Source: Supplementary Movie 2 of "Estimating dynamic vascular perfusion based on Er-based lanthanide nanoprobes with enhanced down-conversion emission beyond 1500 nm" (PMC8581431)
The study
The authors make Er-DCNPs, erbium/cerium co-doped, PEG-coated nanoparticles that are excited at 808 nm and emit near 1530 nm (the NIR-IIb window, 1500-1700 nm). They test them as an injected contrast agent for imaging blood vessels and blood flow in mice, including models of peripheral artery disease.

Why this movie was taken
It is part of the tests of real-time imaging in mice without induced vascular disease. One mouse, dissected in situ and fixed on its back, is filmed whole; the strain is not stated for this movie. Er-DCNPs (100 µl) are injected intravenously and, according to the methods, the video begins with the injection. Single panel, greyscale: brightness reports probe emission collected with an InGaAs camera (640 × 512 pixels; 1500 nm long-pass filter; 100 ms exposure). There is no other label. In the paper, signal is also measured over time in regions placed on the heart and the lung. No clock or scale bar is printed; the frame interval is not stated.

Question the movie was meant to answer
Where does the probe signal appear in the body after intravenous injection, when, and how does it change over time in vessels and organs?

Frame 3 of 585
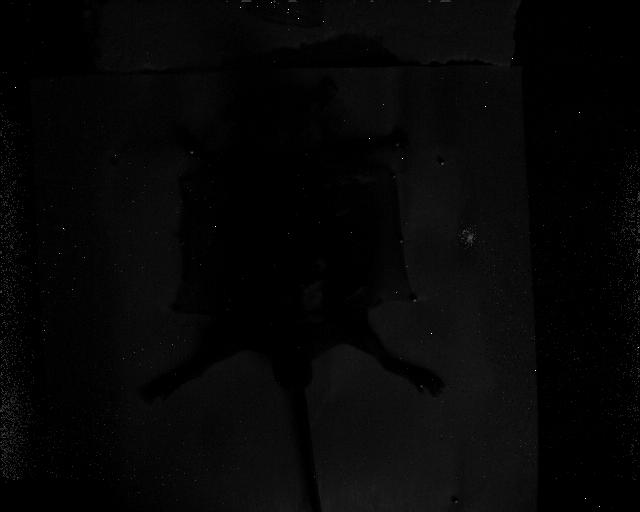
The system is the closed circulation of one mouse laid on its back, with the belly skin apparently opened and spread to either side of the trunk; whether the chest and abdominal walls beneath are intact cannot be seen yet. Blood from the systemic veins returns through the venae cavae to the right heart, crosses the lung capillaries, returns to the left heart and leaves through the aorta for the organs and limbs. Er-DCNPs injected into a vein should ride that loop, so the order in which heart, lungs and other organs light up would report blood transit. In other work, PEG-coated nanoparticles stay in the blood for a while, then collect in liver and spleen (PMC8367985); lasting signal there could therefore mean capture as well as blood content.

At this moment no detectable probe has reached the imaged tissues. The trunk, hind limbs and tail are darker than the faintly lit backing, and no heart, lung or vessel stands out, as expected if tissue emits almost nothing of its own beyond 1500 nm. Faint patches in the lower abdomen have no vessel shape and are probably background light, while the scattered bright points also lie outside the animal and are detector noise. This gives the baseline; whether the heart is beating cannot be seen yet.

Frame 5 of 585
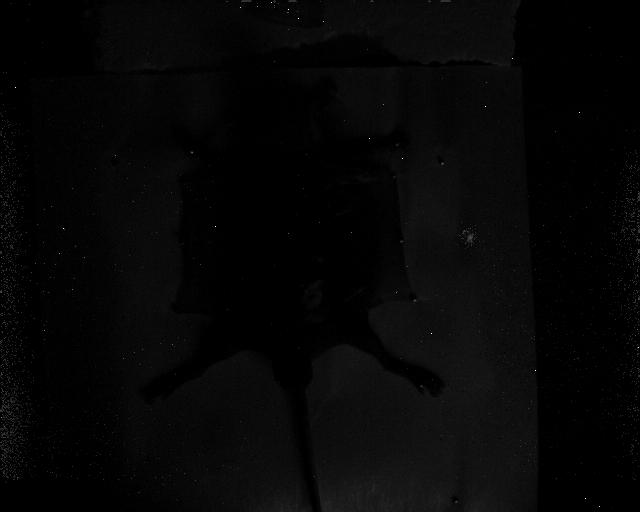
The circulation has still not carried detectable Er-DCNPs into view: the chest, abdomen, hind limbs and tail stay as dark as before, and no heart, lung or vessel outline has emerged. The small patch in the lower abdomen keeps its shape and faintness. That fits the earlier reading of background light, since probe arriving in blood should brighten and spread along vessels.

The visible tail also shows no bright line along its veins. If the injection was made into a tail vein, as is common in mice though not stated here, the bolus has probably not yet entered this stretch, or is too dilute or too deep to detect. The interval is only two frames, probably a fraction of a second if the camera ran near its exposure time, so the lack of signal says nothing yet about how fast blood is flowing.

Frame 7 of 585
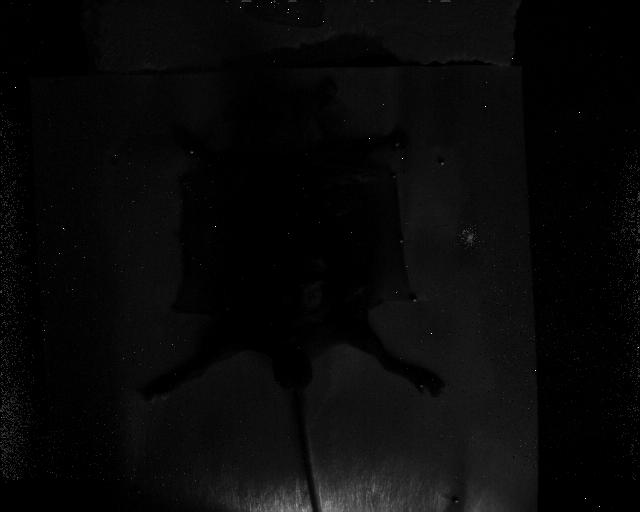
The circulation still carries no detectable Er-DCNPs. The heart, lung, abdominal and limb regions stay dark, and the tail crosses the newly lit backing as a dark strip with no bright vein inside it. The glow appeared within a frame or two, spreading broadly over the backing around the far end of the visible tail. A second patch beside one hind paw flared and mostly faded. Probe in blood should instead follow a vessel toward the trunk, so this light comes from outside the animal.

One guess is that a syringe loaded with probe is being held near the tail, just out of view, and its emission is lighting the backing; light reflected from the operator's hands or tools could do the same. Either would fit preparation for tail-vein injection, but neither shows that probe has entered the blood, so transit to the heart cannot yet be timed. The slightly clearer lower-abdominal patches probably reflect this stray light too.

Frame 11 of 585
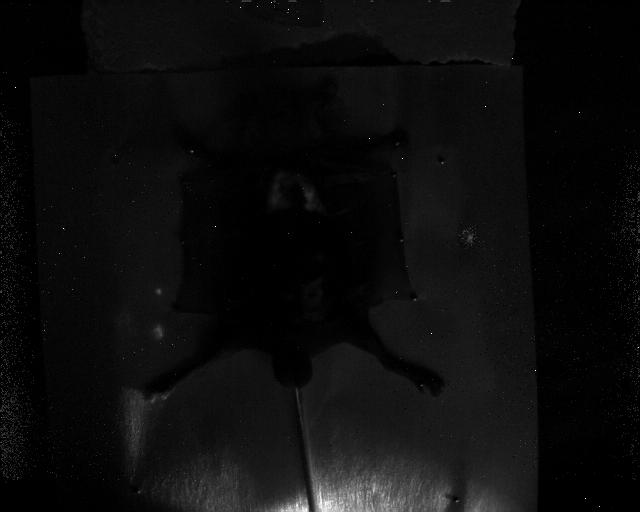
The circulation has now taken up the Er-DCNPs and is carrying them through the chest on what looks like their first pass. A thin line brightens inside the tail up to its root, as expected for a filling tail vein; this supports the guess of tail-vein injection, although light still spills over the backing and past one hind paw. Almost at once a faint ring appears in the chest, and over the next two frames it brightens into an arch with two limbs around a dark centre.

The arch is probably the two lungs, whose dense capillaries receive all the right heart's output, flanking a heart not yet bright. Probe must cross the right heart first, but that step is not resolved here. The vena cava linking tail to chest is not seen, probably because overlying organs hide it. Abdomen and limbs remain dark, so no systemic arterial delivery is detectable yet.

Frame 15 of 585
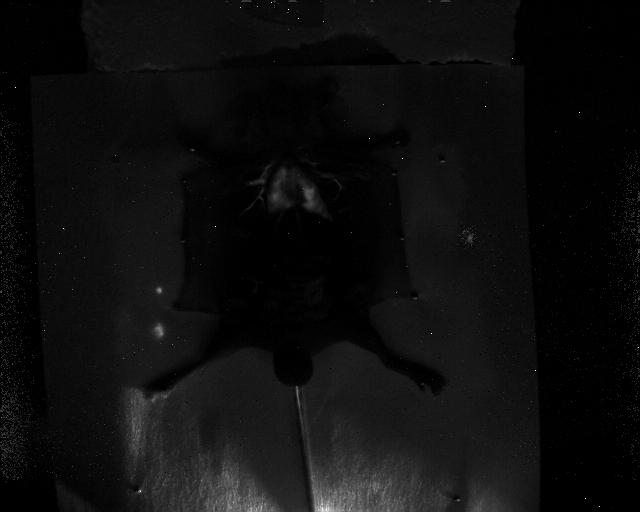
The circulation has moved from lung filling to systemic delivery: Er-DCNPs have probably crossed the lung capillaries, returned to the left heart and been ejected into the aorta. The lungs brighten first; then, three or four frames after they began to fill, thin vessels emerge near the armpits, faintly on one side before both, and lengthen into branches toward the spread skin. Their timing and outward filling suggest arteries, probably axillary and lateral thoracic branches. Venous backflow is less likely given the outward, two-sided spread.

The dark centre between the lungs partly fills, perhaps with probe in the left heart, though overlying vessels could contribute. Paired thin lines below the chest could be superior epigastric arteries, which continue from the internal thoracic arteries. These surface vessels suggest the chest wall is intact. A faint branched vessel in the lower abdomen begins to fill at about the same time as the armpit branches, so aortic delivery already reaches that level, while the groins and hind limbs stay dark. The tail vein remains bright, so probe is probably still entering.

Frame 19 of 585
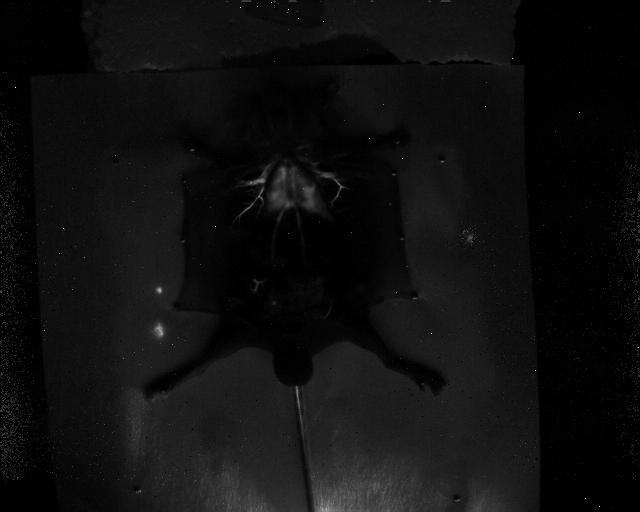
The left heart is now driving Er-DCNP-labelled blood deeper into the systemic arteries, while lung filling nears its first-pass peak. The brightest lung patch, on one side, stops brightening and begins to fall back, while the opposite lung is still gaining. The axillary branches brighten on both sides and fill further out, as expected when the bolus passes from pulmonary capillaries into the aorta.

Paired lines now flank the midline of the chest and continue below it, lengthening tailward. This strengthens their reading as internal thoracic arteries supplying the superior epigastrics. They also explain the filling of the dark centre, which brightens in step with the arteries rather than the lungs, better than probe in the left heart does.

In the lower abdomen the small branched vessel on one side brightens, followed by a curved one on the other. The epigastric lines end visibly short of both, so these are probably fed separately. The branched one filled with the armpit arteries and before any groin vessel, so a gut artery or a deep branch near the aorta is likelier than a femoral branch. The hind limbs stay dark, possibly because skin and fur hide their vessels. The tail vein is still lit, but fading glow over the backing may mean that injection is ending.

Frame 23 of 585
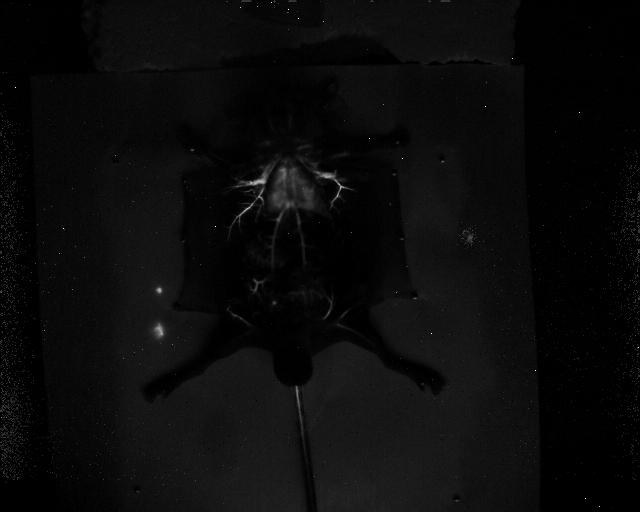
The left heart's output is now reaching the roots of the hind limbs. Er-DCNPs light a thin line at one groin, then a forked vessel at the other, with one arm lengthening along the thigh. These are probably femoral arteries and superficial branches toward the flank skin, since they fill after the chest arteries and on both sides. Their appearance weakens my suggestion that skin and fur hid the limb vessels: blood had probably not yet delivered enough probe. The lower legs and paws remain dark.

The epigastric arteries brighten and show short side twigs, as expected for branches feeding abdominal-wall muscle. Faint looping signal beside one of them, and an arch in the lower abdomen, may be early filling of gut vessels. The bright patch in one lung dims while the other lung holds steady and the axillary branches brighten, so first-pass washout into the arteries has begun on at least one side.

The extra glow around the far tail has nearly gone, although the rest of the backing is still faintly lit, so probe held near the tail may have been withdrawn and injection may have ended. The tail vein still shines without that glow, confirming that its signal comes from probe inside the tail, some of it still draining.

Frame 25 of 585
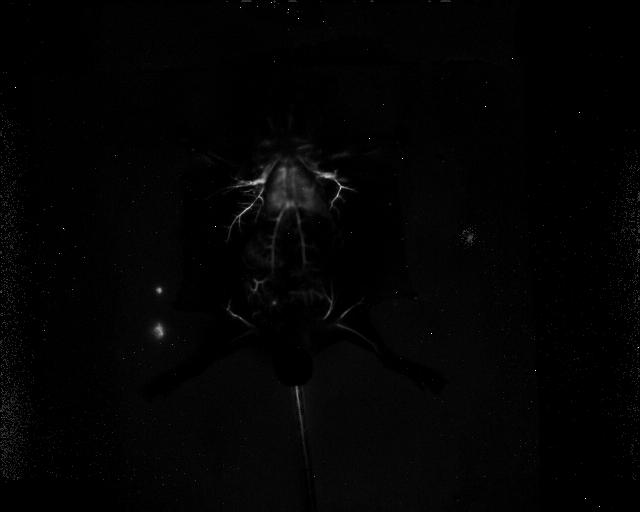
The left heart keeps pushing Er-DCNPs into the limb and abdominal-wall arteries. The thigh vessel on the better-filled side is now traceable toward the knee, and a fainter line enters the opposite thigh, as expected for femoral arteries filling outward; the paws remain dark. Side twigs of the epigastric arteries stand out more clearly, as does a comb-like set of fine vessels in the lower abdomen. Those could be gut-wall or mesenteric vessels, or branches in the abdominal wall. Lungs and axillary branches barely change.

The general light on the backing fades while the vessels stay bright, so their signal comes from probe rather than ambient light, and the darker background alone may make thin vessels clearer. This loss is probably a change in room lighting and does not itself date the end of injection. The tail vein holds its brightness near the root and changes little along its middle stretch. What vanishes further out is mainly light reflected from the tail's edge, so drainage of the vein toward the trunk is not shown here.

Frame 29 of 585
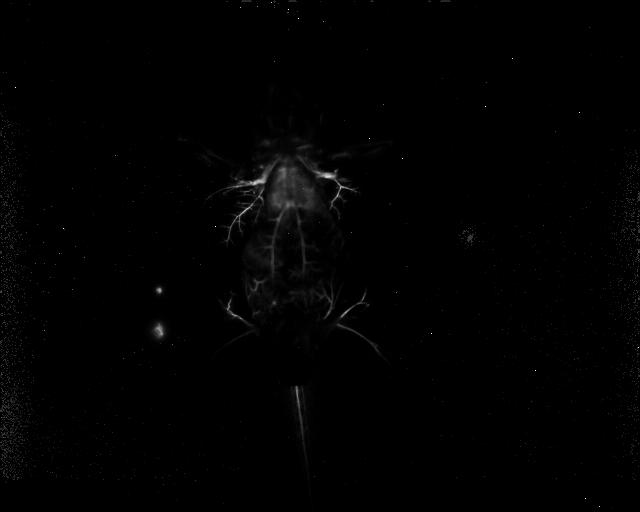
The arterial tree is still filling outward, and blood carrying Er-DCNPs now reaches smaller, more distant branches. The better-filled femoral artery lengthens steadily past its earlier end near the knee, while the groin branch toward the flank skin gains length and a forked tip. A forelimb branch from one armpit also extends, but the paws stay dark. The lungs and large axillary trunks change little, so the visible progress is mainly in the periphery.

In the lower abdomen, the curved vessel near one groin fans headward, and the comb-like set seems to join it. This favours inferior epigastric branches in the abdominal wall over gut vessels, and fits an iliac or femoral supply. Faint lines and haze toward both flanks may be fine wall vessels or deeper organs beginning to fill, though the darker background could also help reveal them. The tail vein keeps almost the same brightness once the stray light has gone, so it still holds probe-laden blood and shows no measurable emptying over this short interval.

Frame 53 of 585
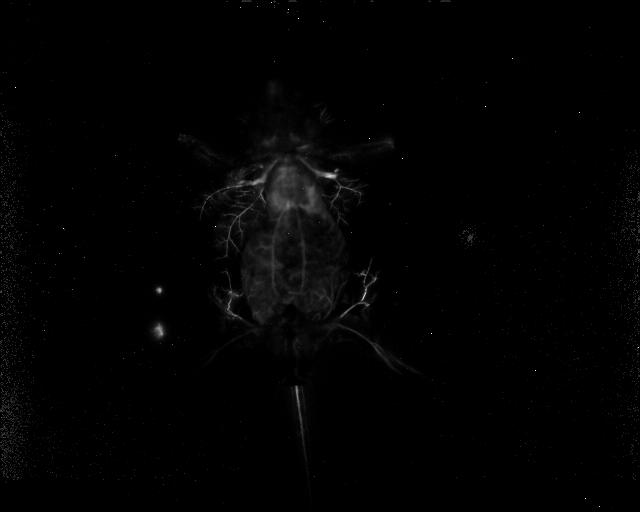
The circulation is passing from arterial first pass into tissue perfusion and recirculation: blood carrying Er-DCNPs is probably spreading from arteries into capillaries and small veins, and some is returning to the lungs. The bright patch in one lung, which had dipped after the first pass, climbs back to its earlier peak, and the opposite lung also gains. Recirculating probe explains this best, though late injection could add to it. Meanwhile arteries near both armpits dim along their proximal branches, while skin vessels lengthen and sprout finer twigs. The abdomen gains a diffuse glow, and the lower-abdominal branches lose contrast within it, as expected when blood in the gut or abdominal wall becomes labelled. The upper abdomen around the midline stays comparatively dark, so no strong liver uptake is evident.

The epigastric lines lengthen, narrowing the gap to the lower-abdominal vessels that I described earlier. Forelimbs and head become faintly visible. Along the better-filled hind limb, signal passes the knee and splits into near-parallel lines, perhaps arterial branches or a returning vein.

If the image is not mirrored, the refilling patch is on the animal's left; lung is the simplest reading because it filled with the other lung on the first pass, but heart is not excluded and no heartbeat is resolved.

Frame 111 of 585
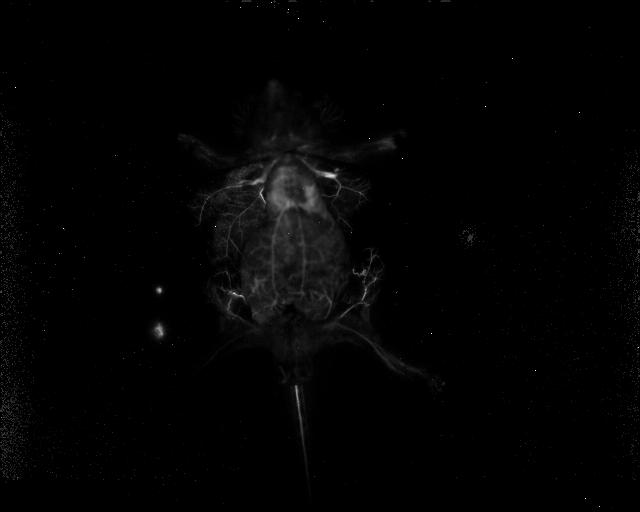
The circulation is moving from a first-pass bolus toward a more even blood label, and the liver is beginning to fill. The upper abdomen just behind the diaphragm more than doubles in brightness from a dark start. In the lower abdomen, the branched vessel that had filled early and then faded into haze returns thicker and brighter, perhaps as a gut vein beside its artery. Blood leaving the gut for the liver through the portal vein would link the two.

Skin arteries near the armpits and groins dim toward their tips, while other vessels fill late: a short segment beside one armpit, a cross-branch at one groin and a coiled vessel at the other. Their delay suggests veins, though slowly filled arterial branches remain possible. Fine haze spreads through the skin, the head outline strengthens, and signal extends down the better-filled hind limb to the paw, as expected when capillary beds fill. The tail vessel is visible further from the root again, perhaps because recirculating probe now reaches the tail.

Both lungs rise and fall together about every 3.4 frames, and the lower patch lengthens tailward at each peak. That is breathing, with the lungs expanding at each inspiration. Beneath this rhythm both lungs still brighten, which supports recirculation and makes lung more likely than heart for the patch.

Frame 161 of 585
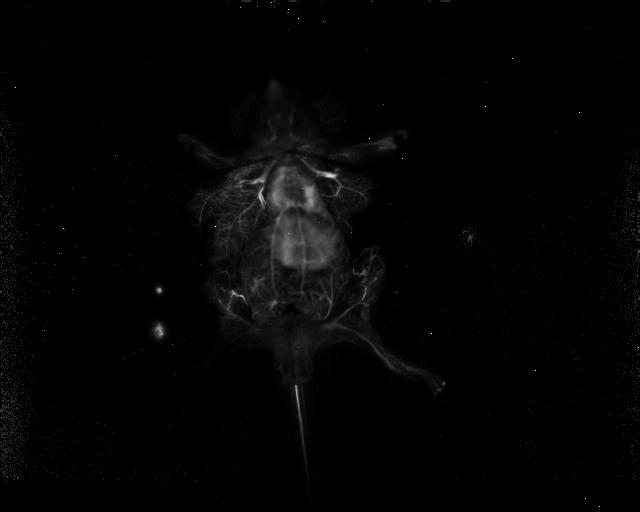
The liver is now filling fast with Er-DCNPs, well after the arteries. A broad organ just tailward of the diaphragm about doubles in brightness from a central haze, spreads toward one flank and gains a sharp tailward edge, while the epigastric lines still cross over it. The liver receives most of its blood from the portal vein, after passage through gut and spleen, so a delay is expected. The lower-abdominal glow has stopped rising: it dips slightly on one side and still creeps up on the other. The thick branched vessel there, perhaps a gut vein, brightens a little more. This fits labelled blood leaving the gut for the liver, but the dip is far too small to account for the liver's rise by itself. Early capture by liver macrophages could add to the rise, but filling alone could also explain it. Stomach wall is less likely but not excluded.

Elsewhere, arterial tips in the skin dim as fine haze spreads, and the better-filled hind limb brightens down to the toes, consistent with capillary and venous filling. The late segment beside one armpit lengthens and appears double, strengthening its reading as a vein. The lungs keep their breathing rhythm and brighten by about a sixth between breaths, as more probe-laden blood returns to them.

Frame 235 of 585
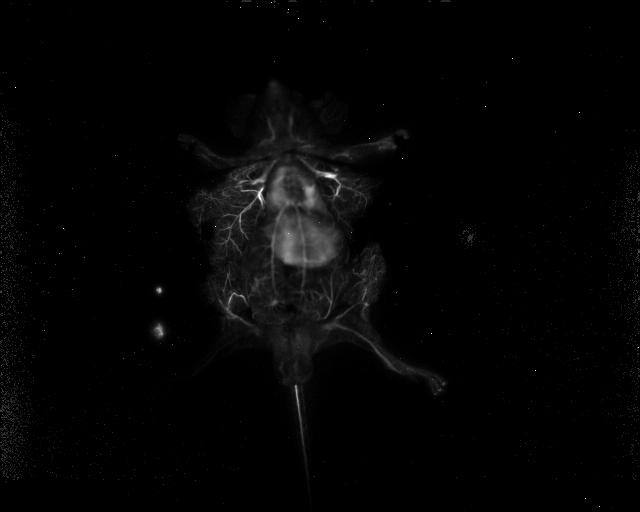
The skin circulation is now emptying through its veins. Beside one armpit, the late double segment becomes the stem of a broad tree whose side branches steadily brighten and widen, while the thin arteries arching toward the skin edge fade into fine haze. This exchange is expected when the concentrated first-pass blood has left the arteries, crossed the capillaries and is collecting on its way to the axillary vein. At the opposite armpit, a thick segment likewise strengthens as the thin outer loop fades.

Paired lines also strengthen in the neck, probably jugular veins draining the head, though carotid arteries are possible, and the faint ear outlines become clearer. A forked vessel near one groin gains contrast, perhaps another vein. The coiled vessel at the other groin fades into haze, so my suggestion that it was a vein looks less likely than a slow-filling artery.

The liver brightens by about a fifth, mostly in the first half of the interval, and becomes more even, while the lower-abdominal glow declines slowly on both sides. This fits continued blood filling through the portal vein, with macrophage capture still unresolved. The lungs gain a little brightness under their breathing rhythm, now about one breath every three and a half frames.

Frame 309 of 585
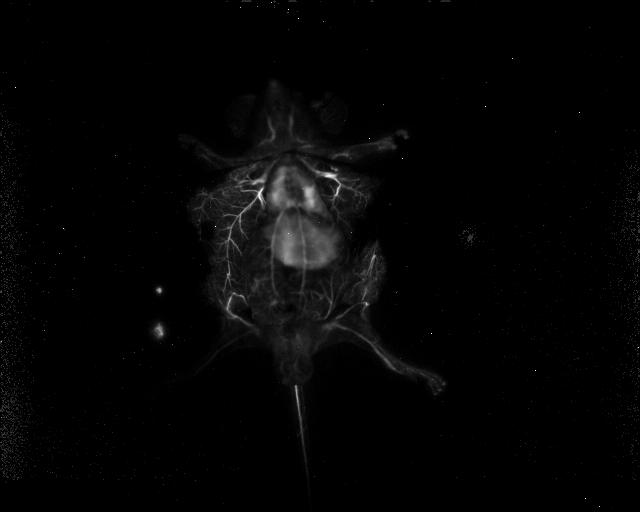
The skin's venous return is now filling further from the armpit, joining the drainage fields of chest and flank. The tree beside one armpit lengthens tailward in thin steps until its stem nearly meets the forked vessel by the groin on that side. This is probably the lateral thoracic vein meeting superficial epigastric veins in the flank skin. Blood in a vein would flow toward the armpit, so the tailward lengthening probably reflects later arrival of Er-DCNPs from more distant capillary beds; a slow-filling artery would lengthen the same way and is not excluded. In the opposite flank skin, a straight vessel brightens late, perhaps a matching vein.

The dimmer hind limb also gains a thin line along its length, showing delayed delivery or drainage there. The liver stops brightening and holds level, which favours blood filling nearing a plateau over strong continuing macrophage capture in this interval. The lungs gain only a few percent beneath their breathing rhythm, so their blood is also close to an even label.

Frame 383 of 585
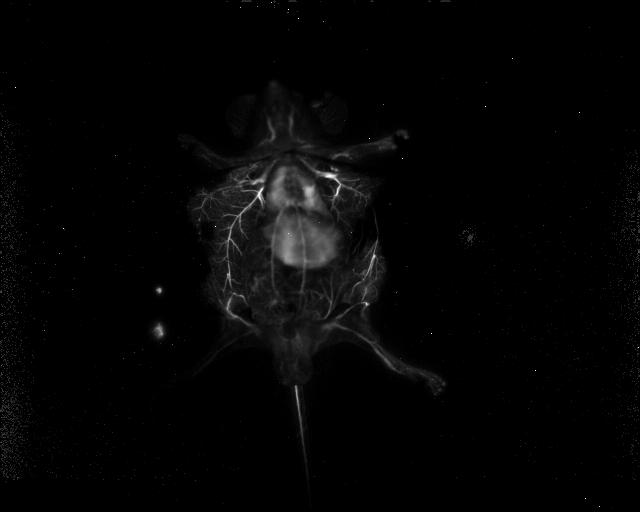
The skin on the slower-draining side is now catching up: its flank vessel is probably a vein collecting Er-DCNP-labelled blood from late-filling capillary beds. The straight segment noted earlier brightens, an oblique side branch appears near its lower end, and a thin line gradually extends headward along the curved skin edge. This is the route expected for drainage through a lateral thoracic vein to the axillary vein, but the line still stops short of the vessels at that armpit. A superficial epigastric artery also carries blood headward from the groin, so direction alone cannot settle it; the long delay after the main arteries favours a vein.

On the other side, the upper venous tree is near a plateau, while its tailward half still gains a little and its link to the groin vessel thickens. Local differences in perfusion, perhaps from stretched or cooled skin, could explain the lag. The liver, level until now, starts a slow second rise of about 5% while the lower-abdominal glow stays flat. A lasting rise without more gut signal is what slow macrophage capture would give, but continued mixing of labelled blood could do the same. The lungs also gain slightly beneath their breathing rhythm.

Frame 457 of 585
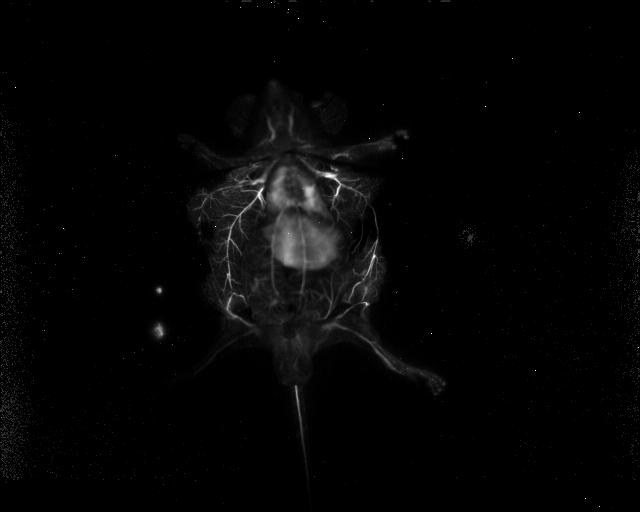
The slower-draining flank now probably has a continuous venous route to the armpit. Er-DCNP-labelled blood advances headward along the curved skin edge until the thin line meets the vessels at that armpit, closing the gap in my last note. An armpit branch that was faint also brightens to meet it. This supports a lateral thoracic vein collecting late-filling skin, although a slow artery joining armpit branches is not excluded. A finer line emerges inside the curve, and the oblique branch lower in the flank lengthens. On the opposite side the main tree is steady, but a long vessel toward the outer skin thickens, so drainage is still building there.

The mouse also takes one deep breath. Near frame 429 both lungs expand and brighten to about 1.4 times their usual peak for two frames while skin and tail hold steady. Shallow, irregular breaths follow for some 16 frames before the regular rhythm returns. This looks like a sigh, which in other work helps keep lung from collapsing and resets the breathing rhythm (PMC10927604).

The liver gains another 5% or so while lower-abdominal glow and limbs do not, so slow capture there becomes a little more plausible. Some of the change at its tailward edge is a shift in resting position after the sigh.

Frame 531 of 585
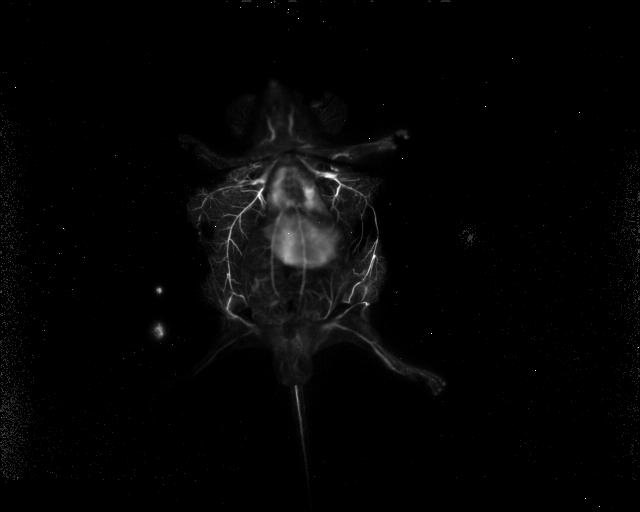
The skin veins are now consolidating as continuous drainage routes, mostly on the slower side. There the curved flank line thickens, the finer line inside it strengthens toward the armpit, and the oblique branch lower down becomes more continuous as Er-DCNPs arrive. On the faster side, the main stem has stopped changing, and its narrow, already traceable link with the forked vessel at the groin strengthens slightly. This supports a lateral thoracic vein connected to superficial epigastric veins. Late tributaries are therefore still filling, though slow arterial branches remain possible.

The liver's tailward edge moves tailward each time the lungs expand and brighten, then returns, about once every four frames. This is the diaphragm descending at each inspiration, so breathing, not heartbeat, drives the regular lung fluctuation.

The lungs between breaths show no further trend, but the liver still brightens by about 3% while the hind paw and lower abdomen hold or fade. The tail vein, steady for most of the movie, now clearly dims near its root, as expected if the injection route is emptying. Most probe probably still circulates, since vessels stay bright, but slow liver capture is now a reasonable, unproven reading.

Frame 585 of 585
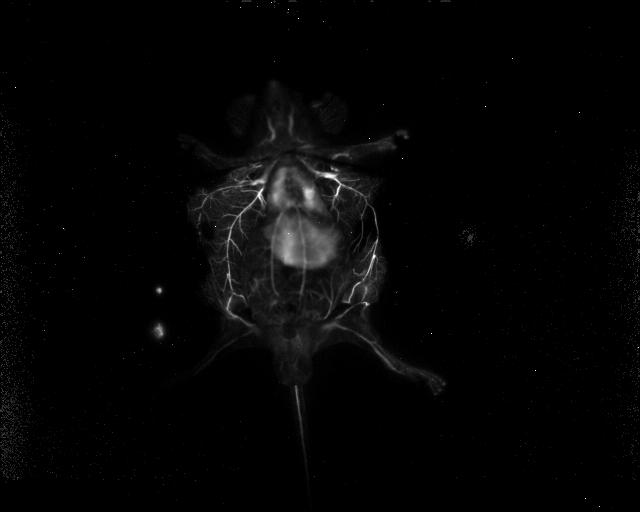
The circulation ends the movie close to a steady state: blood labelled with Er-DCNPs fills organs and skin vessels, and only slow changes remain. The faster flank's main stem holds steady, while on the slower side the curved line gains a few percent and the finer line inside it still strengthens, so late filling there has slowed but not stopped. The epigastric lines and probable jugular veins persist. The tail vessel also persists but keeps dimming, as residual probe drains from the injection route.

Vessels stay sharp against darker skin, so much of the probe probably remains in the blood without rapid leakage, as expected for a PEG-coated particle; other PEG-coated nanoparticles had blood half-lives of two to three hours in mice while liver signal was already raised at five minutes (PMC8367985). The liver here rises by about 2% more, so blood filling and early macrophage capture remain unresolved.

The bright lower-chest patch lengthens tailward, then shortens again, with each breath of about four frames; heartbeat is still not resolved. Faint signals in the lower abdomen shift slightly, perhaps through gut movement or breathing. Slow clearance would need longer observation.

